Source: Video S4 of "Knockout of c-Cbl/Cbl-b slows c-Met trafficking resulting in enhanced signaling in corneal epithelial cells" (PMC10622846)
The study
The authors use CRISPR-Cas9 to remove the E3 ubiquitin ligases c-Cbl and Cbl-b from immortalized human corneal epithelial cells (hTCEpi) and test how this affects responses to hepatocyte growth factor (HGF), the ligand of the receptor c-Met.

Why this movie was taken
It is one of four movies of an in vitro wound assay. Cells were grown around a 2 mm silicone plug to about 95% confluency and serum starved; the plug was then removed, leaving a round area without cells. The four conditions are control cells (Cas9 only) or double knockout cells (DKO, lacking both ligases), each without or with 50 ng/ml HGF. Neither the caption nor the frames say which condition this is, so cell line and treatment are unsure. Single panel, brightfield, 4x objective, no fluorescent marker. One image every 15 min for 24 h; the clock is in hours:minutes. Scale bar 500 µm.

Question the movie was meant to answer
What happens to the cell-free area and the cells around it over 24 h in this condition?

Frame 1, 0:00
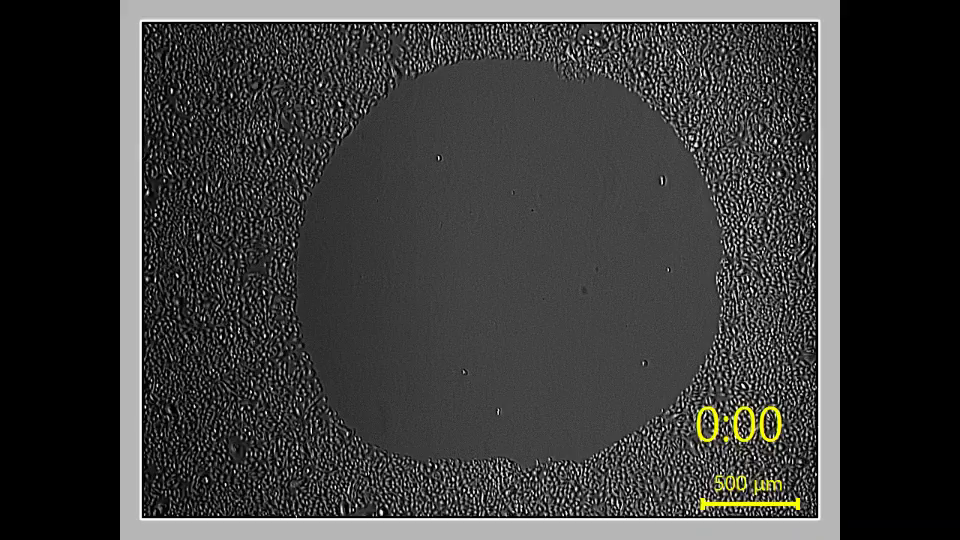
Human corneal epithelial cells form a nearly confluent sheet around bare substrate, and the edge cells have just gained free space on one side. In the cornea, such a sheet closes wounds mainly by collective migration: edge cells extend actin-driven lamellipodia and pull on the substrate, while cell-cell junctions keep the followers coupled, and division restores cell number later. HGF can drive this through c-Met, a receptor tyrosine kinase that signals via Erk and Akt and can also loosen junctions. c-Cbl and Cbl-b ubiquitylate activated c-Met, marking it for lysosomal degradation, so losing them should prolong signaling. The experiment asks whether that changes closure; which cells these are, and whether HGF is present, cannot be told here.

At 0:00 the cells have not visibly begun to migrate. The cell-free area is about 2.1-2.2 mm across, matching the plug, and its rim is mostly smooth, without projecting fingers or leader cells. Small irregularities at the rim probably come from plug removal. Because cells grew around the plug, most edge cells were probably spared the damage of a scrape. Behind them the cells are small and densely packed, with a few narrow gaps, as expected near 95% confluency. Lamellipodia could be too thin to resolve at 4x.

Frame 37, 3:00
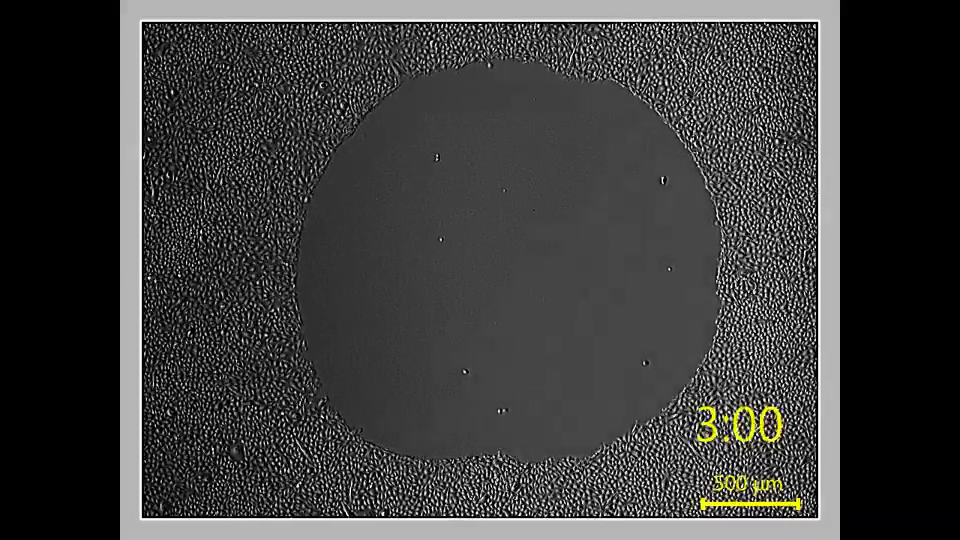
The sheet is still in a lag before closure. The edge cells have barely entered the free space over 3 h: the cell-free area stays about 2.1 mm across, and any advance is at most about a cell width. The rim is slightly more uneven, but no leader cells or fingers have formed. In other epithelia, cells need hours to polarize, build lamellipodia and transmit pulling forces and Erk activity to followers; a similar delay is probable here, though none of it is resolved at 4x.

The cells behind the rim have changed more. They have filled most of the narrow gaps seen at the start, and by about 2 h they form a more evenly packed mosaic, probably by spreading and small rearrangements that tighten contacts; a focus shift could contribute to the texture. Division is unlikely to have packed a whole sheet in 3 h, but it has probably not stopped: two rounded cells stranded on the bare substrate each become a pair between about 2:00 and 2:30, most likely by dividing. The sheet shows no scattering, and this early pause does not reveal genotype or HGF treatment.

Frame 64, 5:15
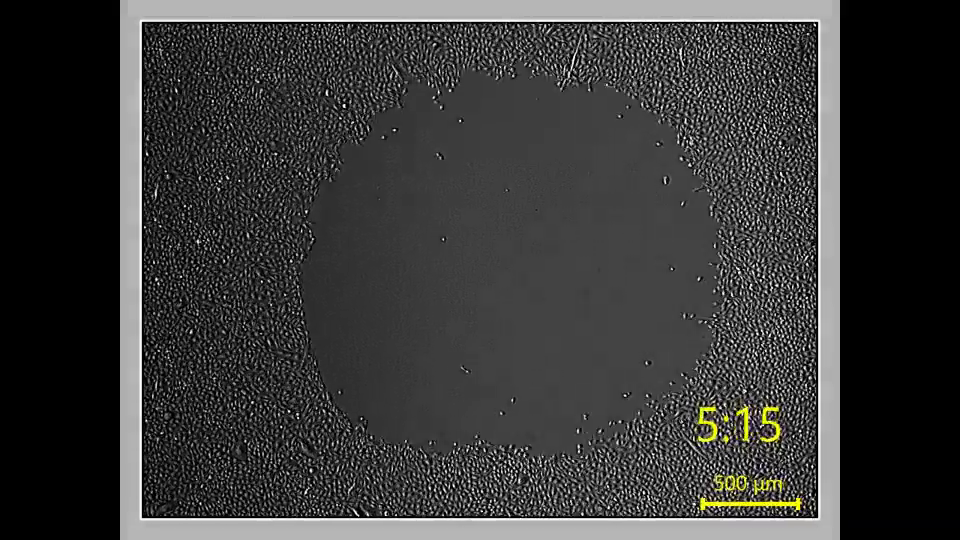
The lag has ended, and the edge cells are now migrating into the free space, many of them singly. The rim roughens and the first separate cells stand just ahead of it by about 3:30-3:45; by 5:15 some are roughly 100-150 µm out, singly or in short chains. The sheet itself has advanced only a few tens of µm, so the cell-free area is still about 2.0-2.1 mm across. One flank stays smoother. The packed cells just behind the rim also start to flow inward, at about 10 µm/h, fading to about 3 µm/h some 300 µm back, so followers are being recruited from the edge backward.

Small debris specks hold nearly still meanwhile, which argues against passive shedding. A rounded cell stranded on the bare substrate splits in two at about 4:30 and spreads out, so live cells divide and crawl here without a sheet. Edge cells have probably polarized, and their traction exceeds the hold of their junctions. Closure is therefore neither purely collective nor purely individual. HGF-c-Met signaling is known to promote such scattering, but the other three conditions also release single cells, and all have covered more area by now, so scattering alone does not identify the condition.

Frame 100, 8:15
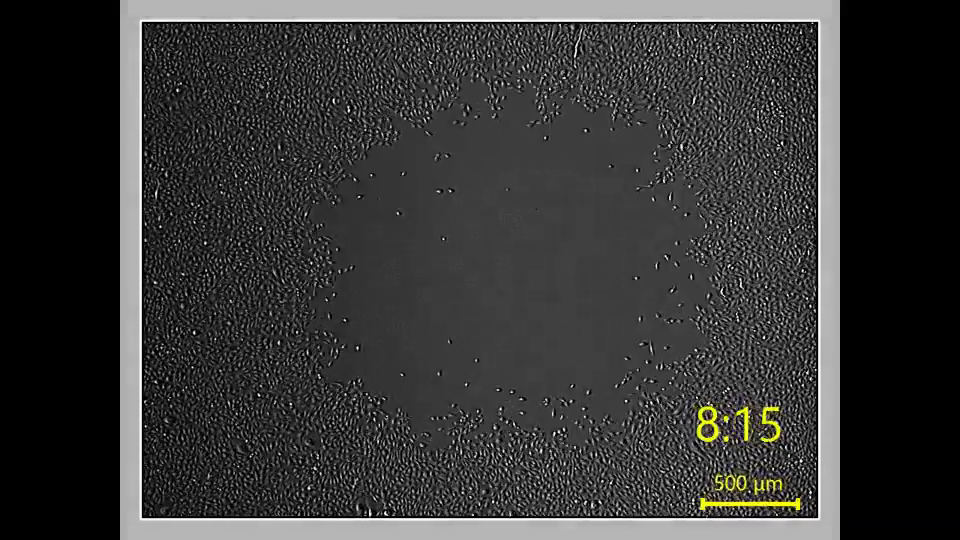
The migratory response has now spread around the whole margin, and the leading cells are outrunning the sheet. The flank that lagged at 5:15 roughens from about 6:15 and releases cells of its own by 8:15, so it was delayed rather than unresponsive. Free cells typically crawl at about 90-105 µm/h, the fastest at some 130 µm/h, and nearly all of those that can be followed move inward. The packed front follows with roughly 70-150 µm of advance, depending on the flank, leaving an area about 1.8 mm across on average (three quarters of the original), with outliers up to about 300 µm ahead.

Such persistence suggests stable front-rear polarity, probably Rac-driven protrusion biased toward free space and away from crowded neighbours. Many rim cells look elongated and separated by gaps, consistent with weaker coupling. Coupling is not lost, however: the packed sheet flows inward at about 20 µm/h near the rim and still at some 8-12 µm/h 300-600 µm behind it, so followers move too.

Cells scatter in all four conditions, and this one has covered least area by 8:15 (about a quarter, against a third to four fifths). The dispersal is therefore no sign in itself of HGF or Cbl loss.

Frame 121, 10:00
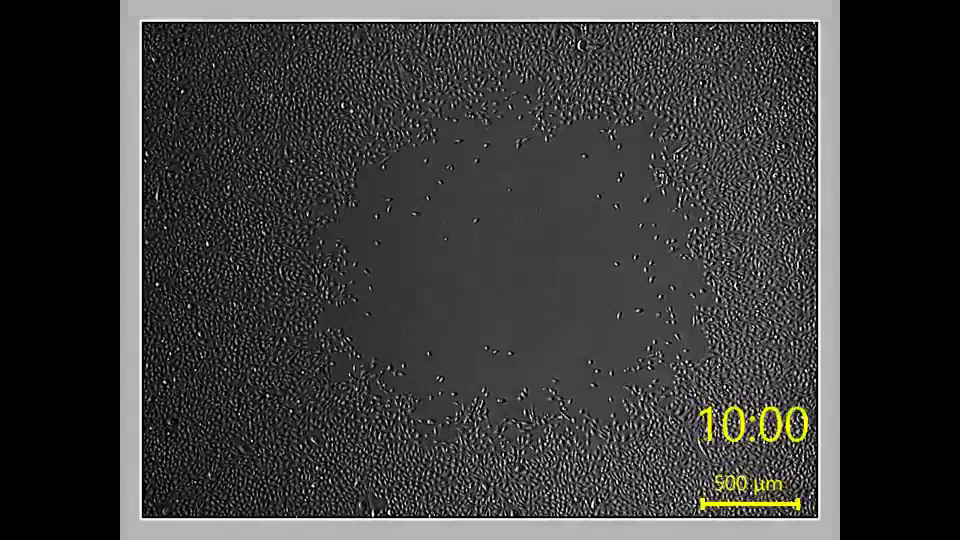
The margin is now a loose band of migrating cells in front of a packed sheet that keeps advancing. Two leaders on one flank cover about 110-125 µm in 1.75 h (60-70 µm/h) and reach roughly 400 µm ahead of the packed edge, which on this flank gains only some 30-45 µm and keeps a bare notch. On other flanks the packed front gains about 65-110 µm in the same time, so the area bordered by the sheet shrinks to about 1.7 mm across on average, and the sheet's own advance accounts for much of the closure.

One leader moves nearly straight inward while the other first slides partly sideways. Across the field about four fifths of the free cells still move inward on balance, but some now drift outward, so persistence is not perfect guidance toward the center. Crawling without followers in visible contact probably reflects self-sustained Rac and Erk activity plus weakened E-cadherin contacts.

The rim is thinned by departing cells, yet packed cells behind it flow inward at about 17 µm/h, slowing to about 5 µm/h some 500 µm back. The supply therefore comes both from spacing out of existing cells and from a moving sheet; division cannot be judged here. The condition remains unidentified.

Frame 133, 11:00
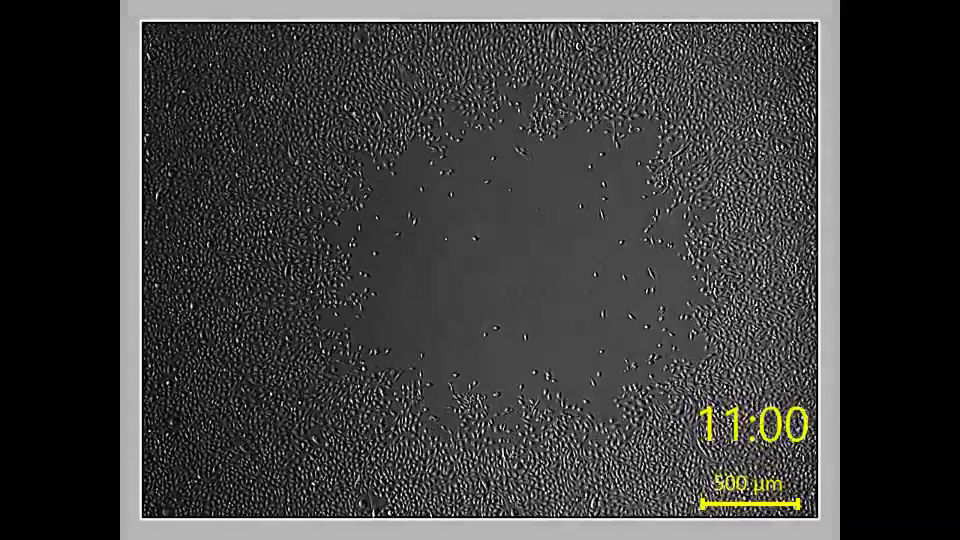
Free cells keep crawling independently ahead of the sheet, and their paths now differ more from one another. Along one flank, several leaders keep heading inward, covering roughly 70-110 µm in this hour, so their polarity holds without visible contact to the sheet. A leader close to them first moves inward, then turns and drifts back some 50-70 µm. About seven in ten free cells have a net inward path, compared with nearly all up to 8:15, while speed stays near 95-105 µm/h. Such turning at constant speed fits a persistent random walk, in which Rac-driven protrusion is occasionally re-formed on another side, better than an attractive cue from the center.

The packed front also moves, by about 30-55 µm on most flanks in this hour, and packed cells flow inward at some 20 µm/h near the rim. One flank makes no gain and keeps its bare notches, so advance is uneven rather than absent. New cells still loosen at the rim, and the middle remains largely empty.

In expanding MDCK islands HGF makes paths straighter (PMC5379206), so wandering is no argument for HGF, though free single cells may behave differently. The condition stays open.

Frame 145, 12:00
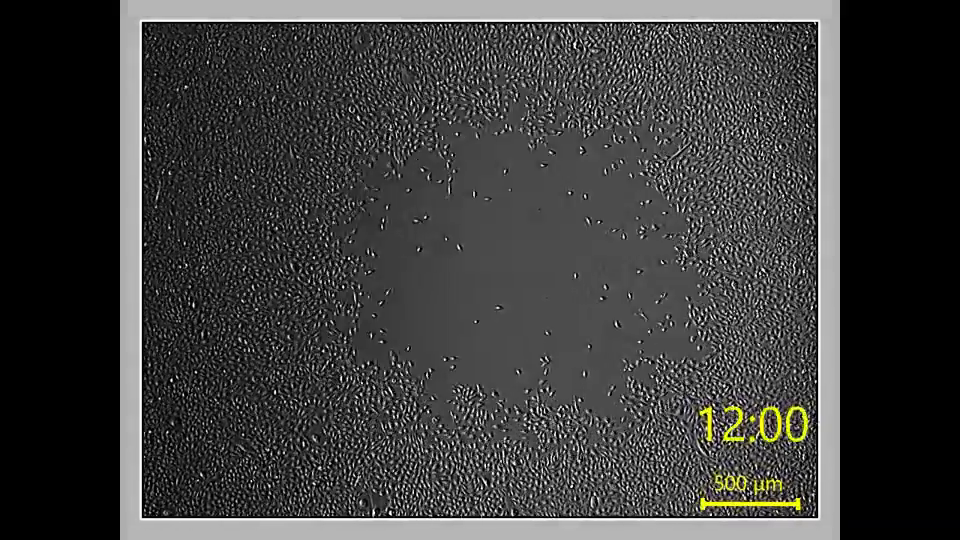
The cells that have left the sheet keep invading as individuals, and their speed stays steadier than their direction. On the flank followed earlier, three leaders move inward by roughly 80-110 µm in this hour. A fourth runs mostly sideways by about 80 µm, and another makes a sideways run before turning inward. On the opposite flank, the foremost cell drifts back by about 90 µm. Motility machinery therefore seems continuously active, while the protrusive front is re-aimed now and then, as in a persistent random walk.

Two isolated cells elsewhere move apart, one by about 110 µm inward and the other by some 80 µm partly sideways, so their spacing grows from about 65 to 130 µm. Migrating cells often disperse after contact through contact inhibition of locomotion, but no contact is resolved in this hour.

Near the first leaders, a looser group mills about with little net advance and the packed edge there barely moves. Elsewhere the edge gains some 20-70 µm, and packed cells near the rim flow inward at almost 30 µm/h. The area bordered by the sheet, 1.5-1.8 mm across, therefore closes at about a third of the speed at which free cells crawl. The condition stays unresolved.

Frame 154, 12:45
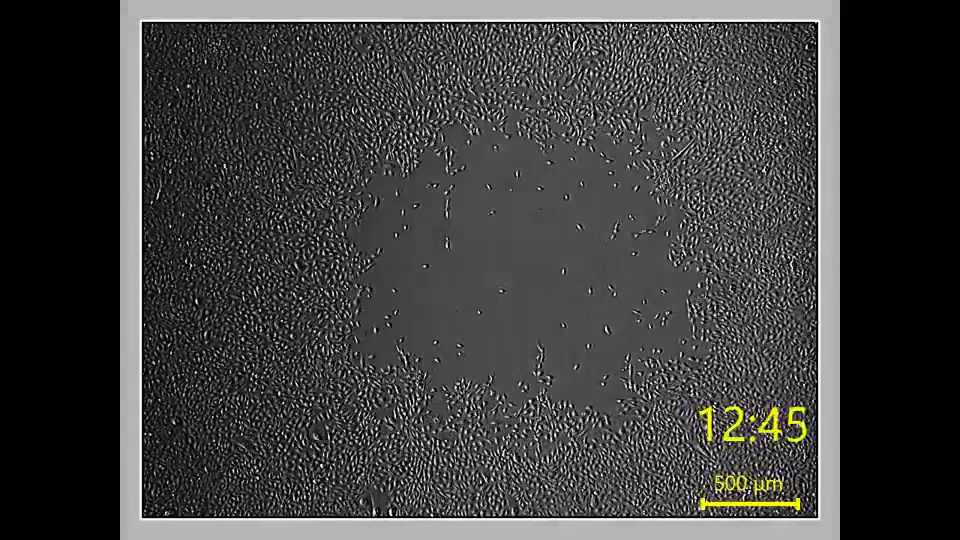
The dispersed cells keep crawling at an undiminished pace, about 100 µm/h, and most, but not all, still move inward on balance. On the flank followed before, four leaders cover about 55-80 µm inward in 45 min (75-105 µm/h). Between them, one cell runs about 70 µm mostly along the margin and slightly back toward the sheet, passing an inward-moving neighbour at about 40 µm and ending close beside another. The first pair separate without an obvious turn at that moment; whether the second pair touch is unresolved. Another cell runs mostly sideways by some 90 µm, and one makes almost no net progress. On the opposite flank, the foremost cell retreats a further 60 µm.

Such opposed paths within one small area argue against a strong shared cue and support self-generated polarity; the remaining inward bias could come simply from crowding behind and free space ahead. Elsewhere cells stretch into a thin, strung-out row, probably through continued traction with slow rear release.

The packed edge advances on every flank, by about 15-45 µm in 45 min, as packed cells flow inward at some 35 µm/h near the rim and about 15 µm/h several hundred µm back. Half of the original area is now enclosed by sheet. The condition stays unidentified.

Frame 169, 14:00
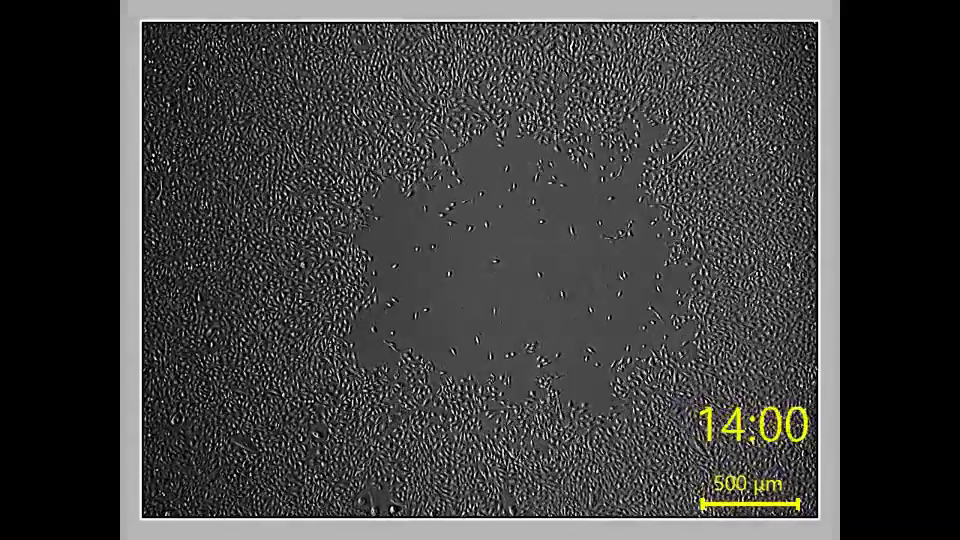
The cells still attached in short rows are now letting go of one another, so the front is dispersing further rather than maturing into stable fingers. The thin row described at 12:45 breaks up into separately placed cells by 14:00, and a stretched file projecting from another part of the rim becomes a loose cluster ahead of it. Such short-lived rows suggest weak, transient contacts, probably through reduced or unstable E-cadherin adhesion, although some could simply be cells sharing a path.

Single-cell motility is undiminished: a pioneer near the middle travels about 140-150 µm in 1.25 h, some 110-120 µm/h, steadily and without visible neighbours.

The packed sheet moves as well. Its flanks creep forward by some 10-50 µm and one by about 90 µm, a mean of about 30 µm/h, while bare notches persist. Packed cells near the rim flow inward at a similar rate, so much of this advance is the sheet itself moving rather than free cells being added in front. The sheet still borders about 1.4-1.7 mm of thinly populated substrate, where dispersed cells populate the area ahead of the seal. HGF and genotype remain unidentified.

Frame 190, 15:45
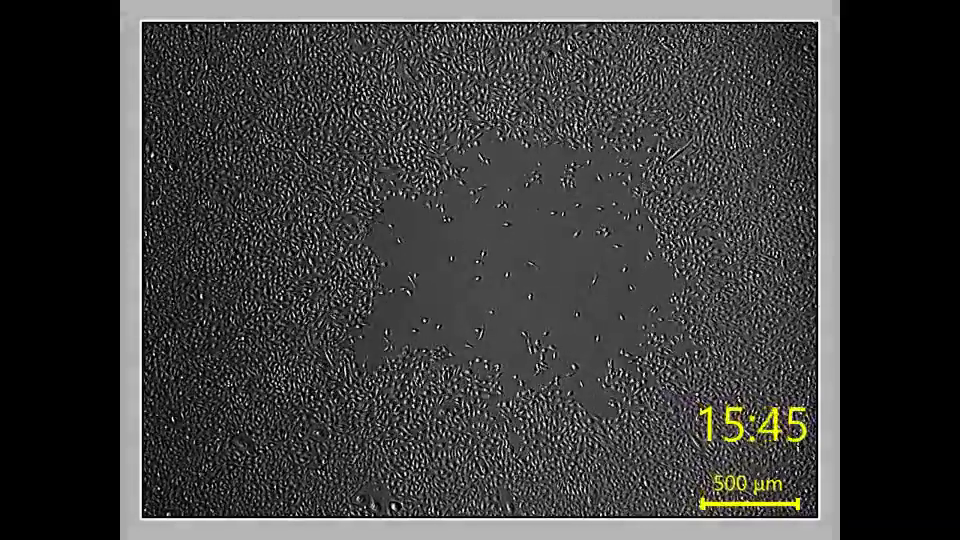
The packed margin keeps closing at much the same pace as before, while single cells keep exploring ahead of it. Most flanks gain roughly 45-75 µm in 1.75 h and one hardly moves, a mean of about 30 µm/h, narrowing the area bordered by the sheet to about 1.3 mm across on average (two fifths of the original area). On the smoother flank, the front gains on several cells that were just ahead of it, some of which now lie close to or within its rim. On the opposite flank, elongated cells newly extend into free space.

Cells also enter from the sides of the bare notches, which are narrower and partly populated, so the notches reflect delayed rather than failed recruitment. Packed cells flow inward at about 20-25 µm/h within 250 µm of the rim and at about 10 µm/h farther back, which indicates that followers move with the edge; rim traction, spreading and crowding could all drive this, and division cannot be judged.

The middle stays sparse because its cells wander without a shared heading, about three in ten now moving outward on balance. A front that advances while shedding cells suggests weakened, not abolished, cohesion. It does not identify HGF or genotype.

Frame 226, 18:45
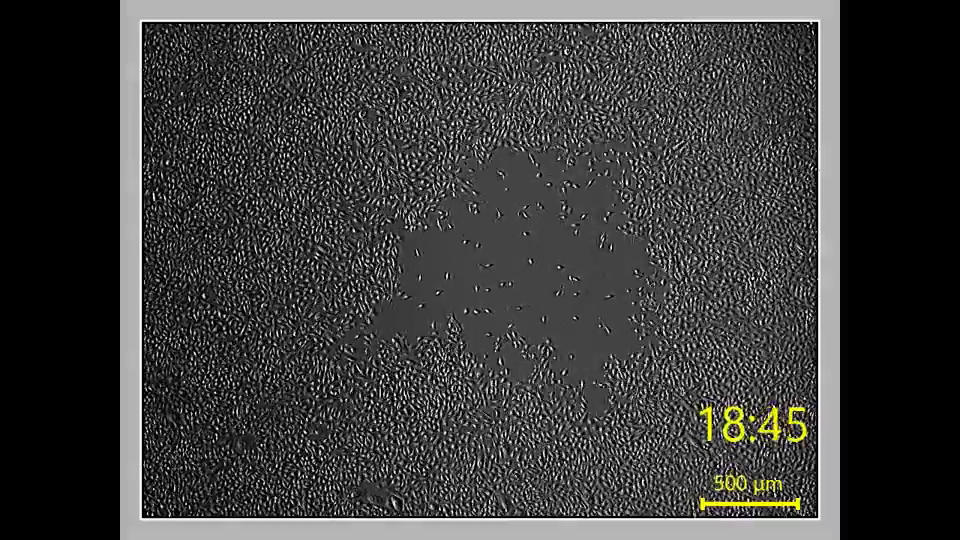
The packed sheet continues to close the gap as a broad but ragged front, while the dispersed cells ahead of it contribute little direction. Its two opposite flanks move inward by roughly 100-140 µm in 3 h (about 35-45 µm/h), close to the mean pace held since about 6 h. Along the other axis the edge gains only some 50 µm or less in places, so the sheet-bordered area is about 1.1-1.3 mm across. Cells also fill a sparsely populated corner, and the bare notches narrow to tapering wedges as cells enter from their sides.

This steady advance involves the followers deeply: packed cells flow inward at about 25 µm/h near the rim and still near 20 µm/h 300-400 µm behind it, where earlier they moved at about 10. Rim-cell traction and rearrangement of followers probably combine; a contribution from division cannot be excluded.

The cells ahead still crawl at about 90 µm/h, but only about six in ten move inward on balance. They remain mostly separate and form no stable island, so motility persists while lasting contacts do not form. As the front reaches them, some nearby cells probably rejoin it, implying that crowding can restore contact despite weak cohesion. HGF and genotype remain unidentified.

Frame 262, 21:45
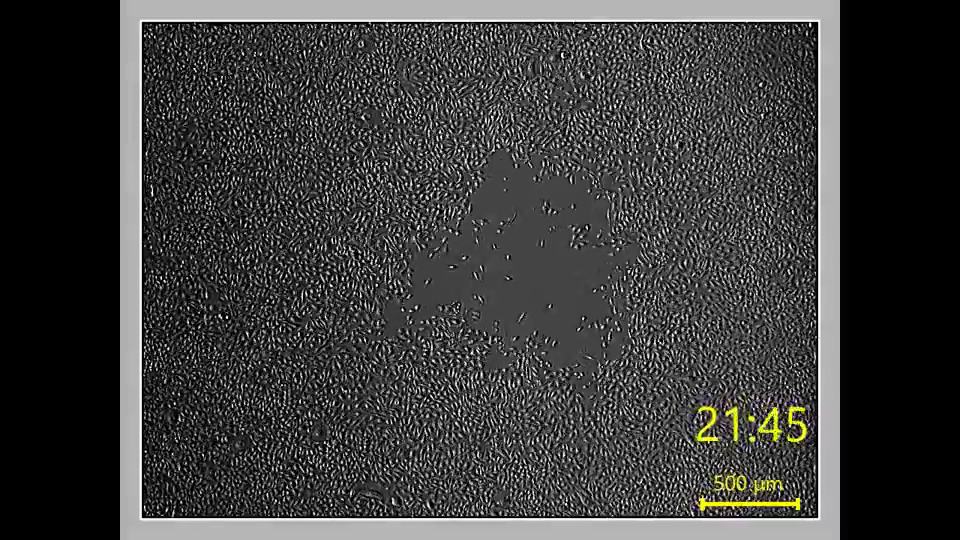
The packed sheet keeps closing at about its earlier pace, overtaking the dispersed cells and sealing its lagging gaps. The two opposite flanks each advance roughly 120-150 µm in 3 h (40-50 µm/h), while part of another edge hardly moves, leaving a sheet-bordered area about 0.8-1.1 mm across. One bare notch stays open until about 20:45, then fills from its sides by 21:45; the other becomes largely populated. Gap filling probably combines rim-cell crawling with crowding from behind; division may contribute.

The center is emptier than at 18:45, so the pioneers have not seeded a growing island there. Many have probably wandered outward or been met by the front, as expected without a shared inward cue. Near one flank, however, several cells gather into a loose cluster by about 20:15 that persists to 21:45, when cells lie between it and the rim. Scattered cells can therefore stay together for over an hour, qualifying my earlier view that lasting contacts do not form; junctions are unresolved, and the condition remains unidentified.

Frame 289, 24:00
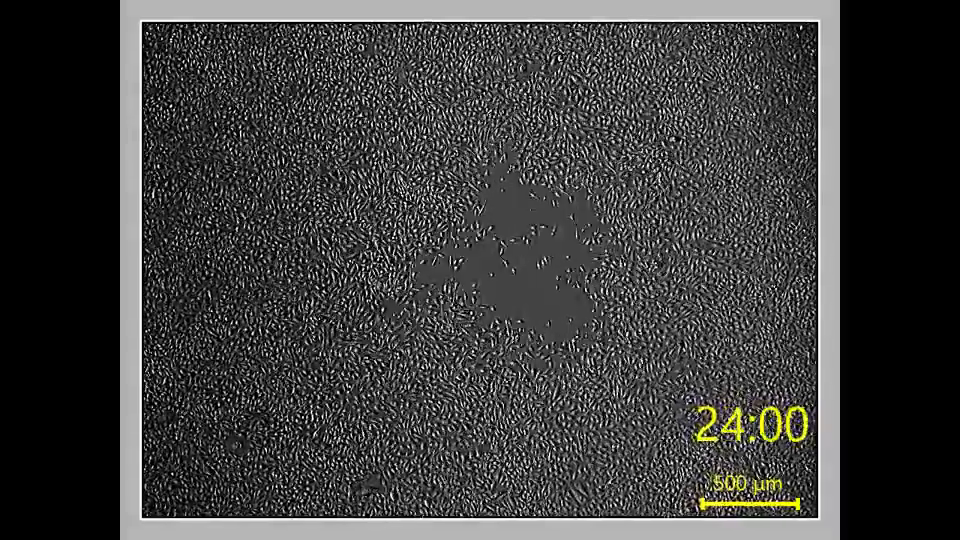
The packed sheet, with dispersed cells still ahead of it, has closed most of the wound, but closure is incomplete at 24 h. Two neighbouring flanks move inward by roughly 100-130 µm in 2.25 h (45-55 µm/h), without slowing. The remaining sparse area is about 0.6-0.9 mm across, with perhaps a tenth of the original area still bare. Side notches fill while one tapering wedge persists, as expected if rim traction and crowding of followers close narrow gaps from their sides.

Packed cells flow inward at about 25 µm/h even 300-400 µm behind the rim, so the sheet still moves as a body. By now cells at the edges of the field have shifted toward the wound, by some 180-190 µm on two opposite sides, so inflow from outside the field supplies part of the new cover; division may add to it.

The cluster noted at 21:45 loosens instead of compacting into an island, which favours transient contacts. By 24:00 separate cells form a broken string partway across the center, so crowding is beginning to subdivide the gap.

Overall, a lag gave way to scattering ahead of a loosely cohesive, steadily flowing sheet. Of the four conditions this one starts latest and closes least, which points toward weaker rather than sustained c-Met signaling, probably an untreated dish, but neither HGF treatment nor genotype is shown.

